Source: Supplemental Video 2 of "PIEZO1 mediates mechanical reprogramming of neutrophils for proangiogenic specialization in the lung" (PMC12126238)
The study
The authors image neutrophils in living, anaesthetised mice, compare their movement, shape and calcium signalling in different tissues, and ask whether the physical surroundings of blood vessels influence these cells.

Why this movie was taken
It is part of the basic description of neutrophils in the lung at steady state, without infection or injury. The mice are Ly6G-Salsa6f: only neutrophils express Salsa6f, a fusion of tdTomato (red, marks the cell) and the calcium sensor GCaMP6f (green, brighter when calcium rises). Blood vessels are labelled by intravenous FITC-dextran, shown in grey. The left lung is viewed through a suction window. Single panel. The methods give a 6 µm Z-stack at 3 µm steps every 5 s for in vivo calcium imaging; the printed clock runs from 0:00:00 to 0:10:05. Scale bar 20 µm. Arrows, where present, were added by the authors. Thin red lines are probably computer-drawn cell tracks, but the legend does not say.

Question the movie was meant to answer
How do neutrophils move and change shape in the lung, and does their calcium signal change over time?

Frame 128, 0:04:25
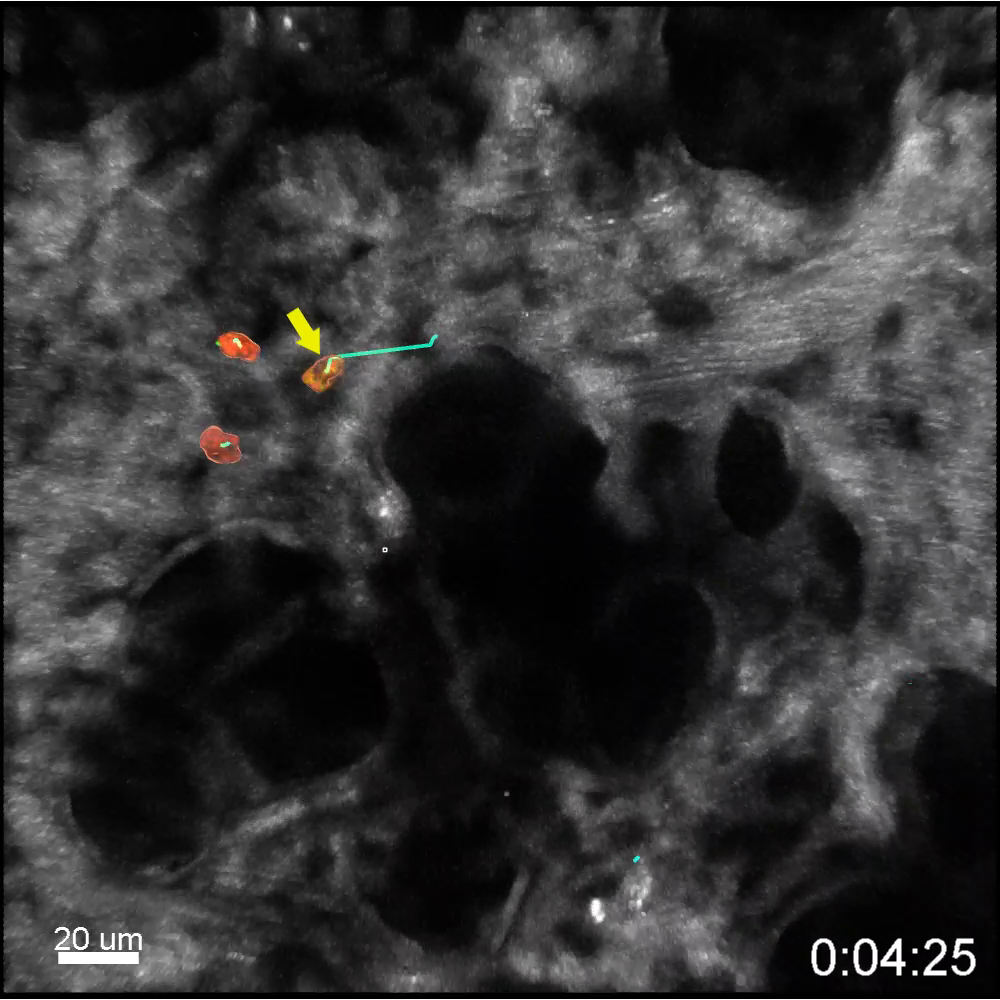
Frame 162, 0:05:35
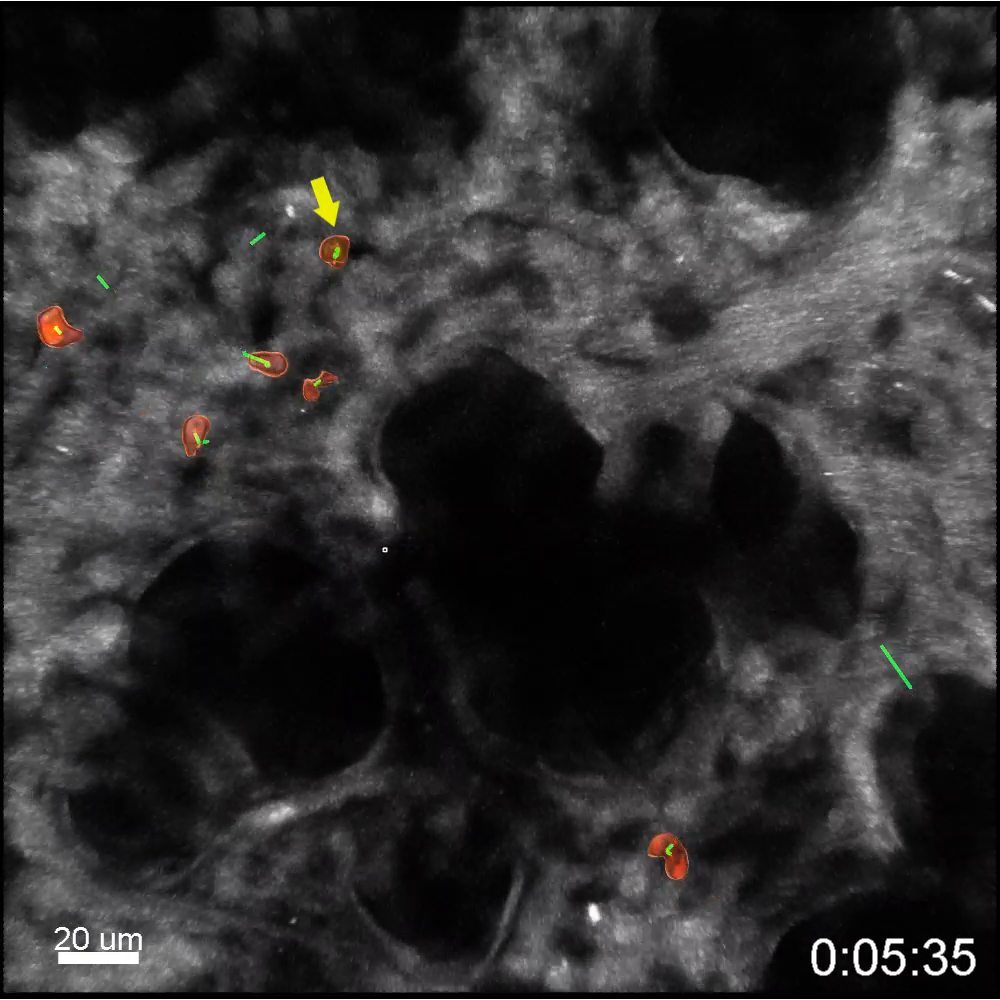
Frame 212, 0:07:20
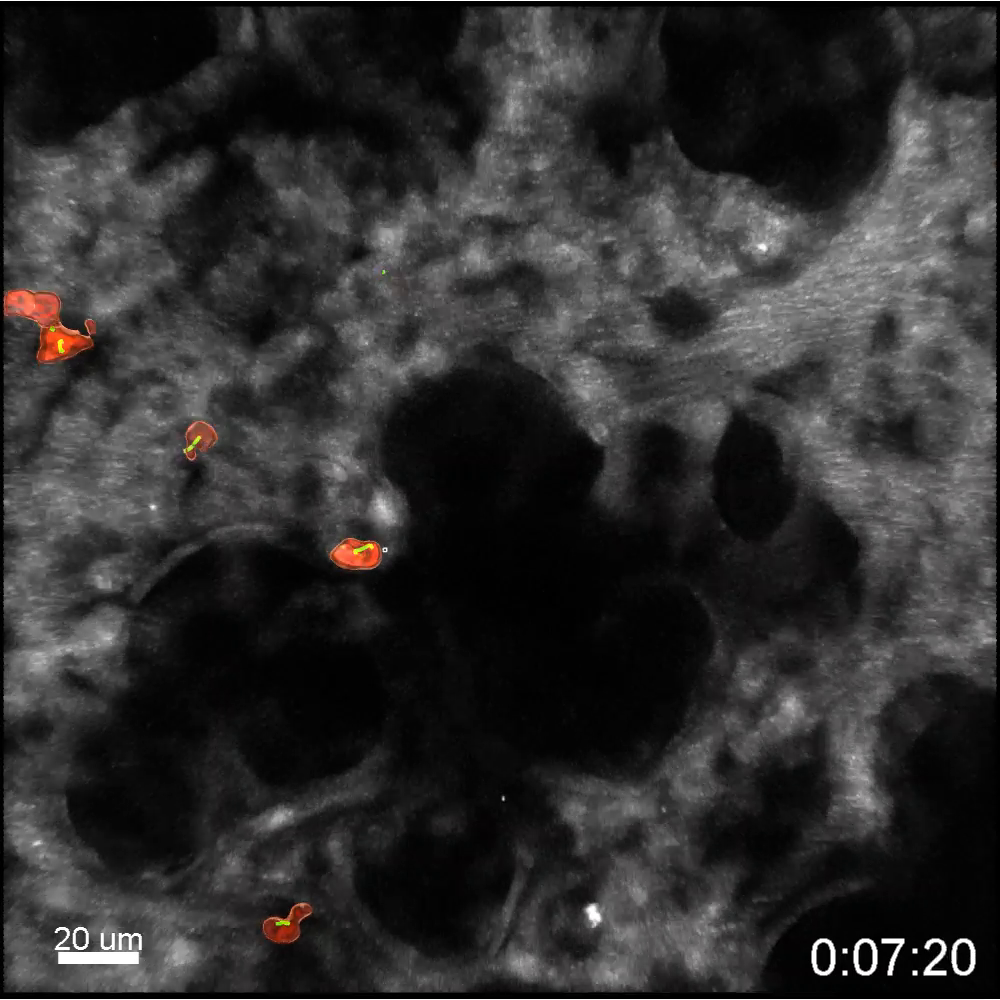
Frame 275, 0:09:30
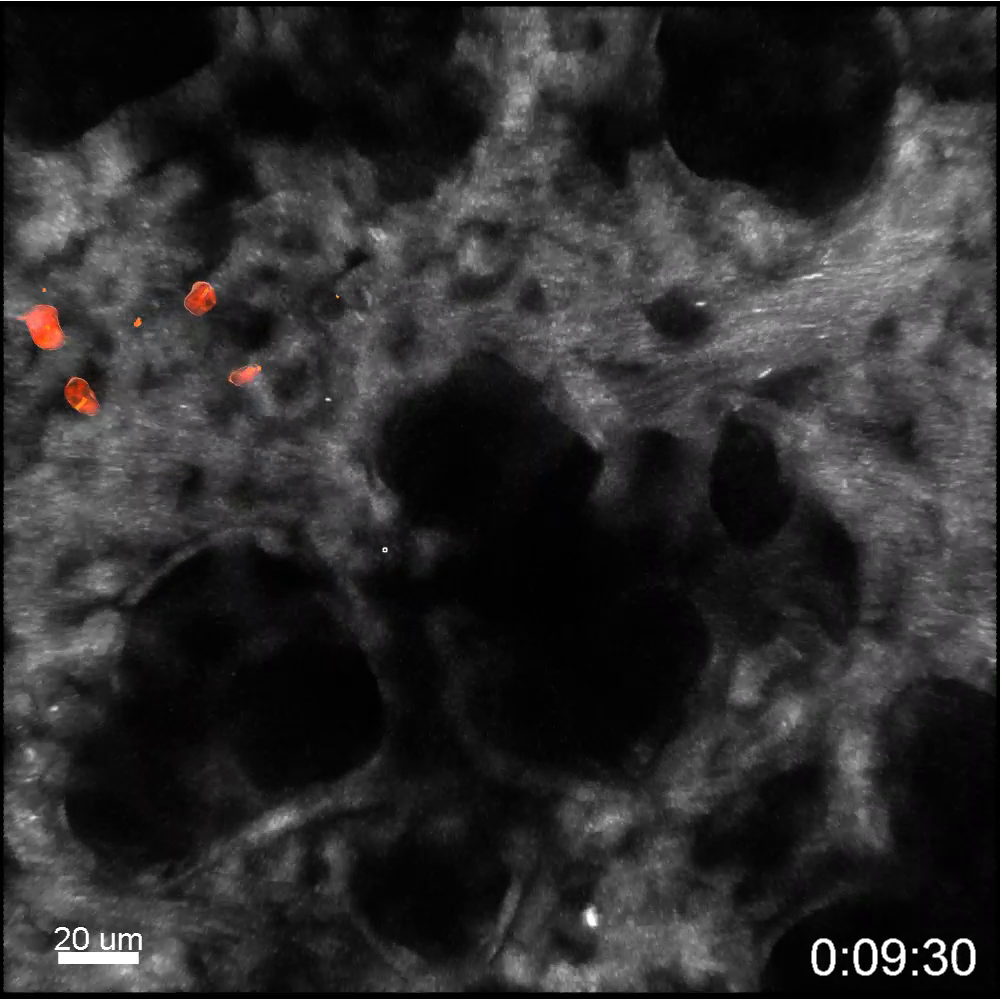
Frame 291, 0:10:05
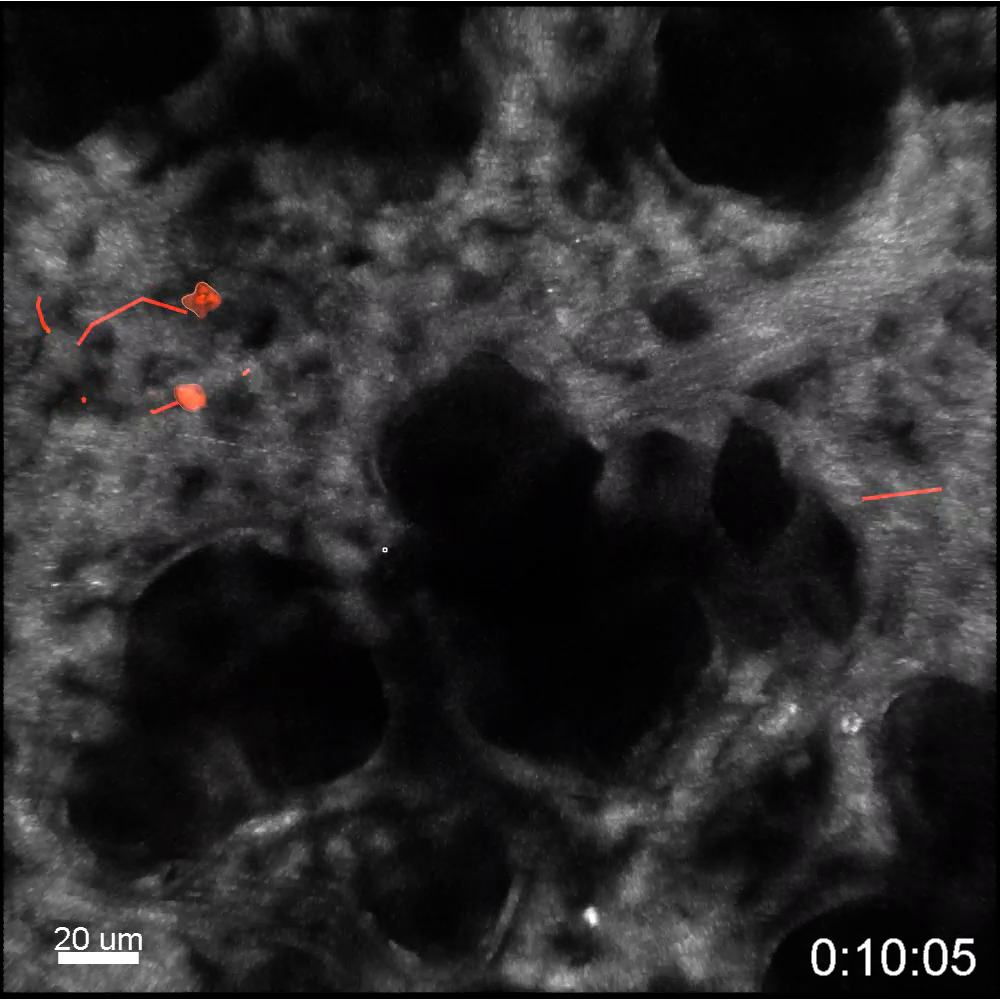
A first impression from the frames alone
FITC-bright material builds up where a neutrophil lodges and fades after it leaves. Seen: bright puncta cluster at this corner near 4:25 and 5:25. A compact bright patch is prominent from about 7:10, beside the neutrophil lodged there since 6:45. It persists after the cell has gone (8:20-8:50) and is weak by 9:10. Inference: plasma may pool next to an obstructed segment, or dye-coated particles or platelets may collect and help the cell lodge. Local leak is possible but fits the fading less well. The timing suggests a local link between plasma content and neutrophil arrest that the notes do not discuss.

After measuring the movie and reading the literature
Bright vessel spot does not follow neutrophil stops
In one lung movie, a flickering bright spot of blood dye beside a place where two neutrophils paused did not step up or down at any of the three arrivals or departures that could be tested and was as bright when no neutrophil was there, so dye build-up behind a lodged cell is not supported, though its late fade remains unexplained.

The first reader saw a bright patch of vascular dye form where a neutrophil lodged at an alveolar corner, then fade after the cell left. The patch is real. The link to lodging is not supported: in 0 of 3 testable transitions, from two cells in one movie, does its mean step up or down (85 to 78, 98 to 101, 100 to 90 grey levels). The first cell's arrival precedes the recording and cannot be tested. Relative to the nearby vessel the patch is equally bright with the first cell (1.62), empty (1.64) and with the second (1.66). While empty it reaches 147, falls to 26 and recovers to 119.

Some evidence goes the other way. Over the whole movie, occupied time points are brighter (circular p=0.017), mostly because the last minute is dark; before 540 s, with motion proxies, p is 0.09. That last fade is real and local: the patch drops to 0.45 of its earlier level, and none of 1,565 other bright-vessel samples falls as far. It begins about 45 s after the second cell leaves. I tested a shift of imaging plane and could not show it. The fade's cause is open, and with one such event a delayed effect of the cell cannot be excluded.

Why does it flicker? Its 43.6 s period is shared by the frame, and it follows a remote signal in the same rows (r=0.59; phase-randomised p=0.012), as a raster scan of a moving lung would give. But this rests on dark air-space tiles (16 of 16 positive); same-row bright vessels barely follow (10 of 16, median r=0.09), and proxies explain 39%. Motion is therefore only the likeliest cause, about 55%; local changes of flow or filling remain possible. Breathing itself is inferred from the ventilator in the Methods.

Does dye gather beside lodging neutrophils elsewhere? During/before ratios are 1.025 in 18 events here and 0.990 in 26 in Video 1; during/after 1.028 (interval just above 1) and 1.021 in 35. An injected 15% rise was recovered. A typical rise of that size is not seen in these two movies; a rare local one is not excluded.

Bright dots are over-represented at this corner, five of six times while empty, but do not generally precede arrivals (18 against 14 expected, 18 arrivals). Their identity is untested.

The source figures and supplements opened do not plot dye near cells. In the nearest opened study, lung microvessels blocked by neutrophil-platelet aggregates lose dye. Verdict: a standing bright corner not locked to lodging, 85%.

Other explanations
1. Plasma pooling beside an obstructed segment (about 0.07). For: higher mean when occupied over the whole movie; fade about 45 s after the second departure; in the main movie dye beside lodging cells is 3% above the level afterwards (1.028 [1.001-1.043], n=18). Against: 0 of 3 steps; full brightness when empty; main movie during/before 1.025 [0.968-1.054], n=18; Video 1 lung 0.990 [0.936-1.066], n=26, and 1.021 [0.958-1.074], n=35. An injected 15% rise was recovered (1.14-1.18). For the second cell at this niche, dye in the ring round it was lower with the cell (1.56) than before (1.81) or after (1.80).
2. Dye-bright particles or platelets collecting and helping arrest (about 0.05). For: dot excess at this site, including 380 and 385 s before arrival at 405 s. Against: across 18 arrivals, 18 puncta-frames in the preceding 30 s against 14.1 by chance (95% 7-21); 6 of the 18 come from one persistently bright site. Untested: no platelet label.
3. Local leak (about 0.01). Against: reverses within tens of seconds and keeps its place. A second, larger dextran is not available.
4. Local change in red-cell content, flow or vessel filling unrelated to neutrophils, or an unlabelled cell in the corner (included in the 0.85; a live alternative to motion, about 0.3). For: the fade is confined to this site and bright vessel tiles in the same rows do not follow it; a dark hole sits beside the patch in several frames. Untested.

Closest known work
Nearest opened: PMC10906226 (passages read). Same kind of lung window with FITC-dextran 70 kDa, labelled neutrophils and platelets; neutrophil-platelet aggregates occlude microvessels in smoke- and flu-exposed mice. Differs: the vascular dye disappears at the blocked vessel, and the mice are diseased. 
PMC9759058 (passages read): cyclic respiratory motion is a considerable challenge in lung two-photon series; same class of artefact, not this patch.
Listings only, not opened: PMC7187339 (motion artefacts), PMC11307048 (platelet uptake of FITC-dextran in vitro), PMC13419584 (neutrophil capillary confinement).
Left as new: nothing supported; only an unexplained fade and dot excess at one site.

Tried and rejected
My earlier idea that the late fade is a shift of imaging plane: rejected as unshown, since 11 of 25 other windows changed more and no other bright site faded as much. My earlier confidence that motion explains the flicker: lowered, since same-row bright vessels do not follow the patch (10 of 16). Patch against whole-frame mean was weak (0.19). Peak tracking failed when the patch faded. A loose dot threshold counted the patch itself. First Video 1 analysis ran out of memory and was redone. The naive occupancy p=0.0003 ignores autocorrelation.

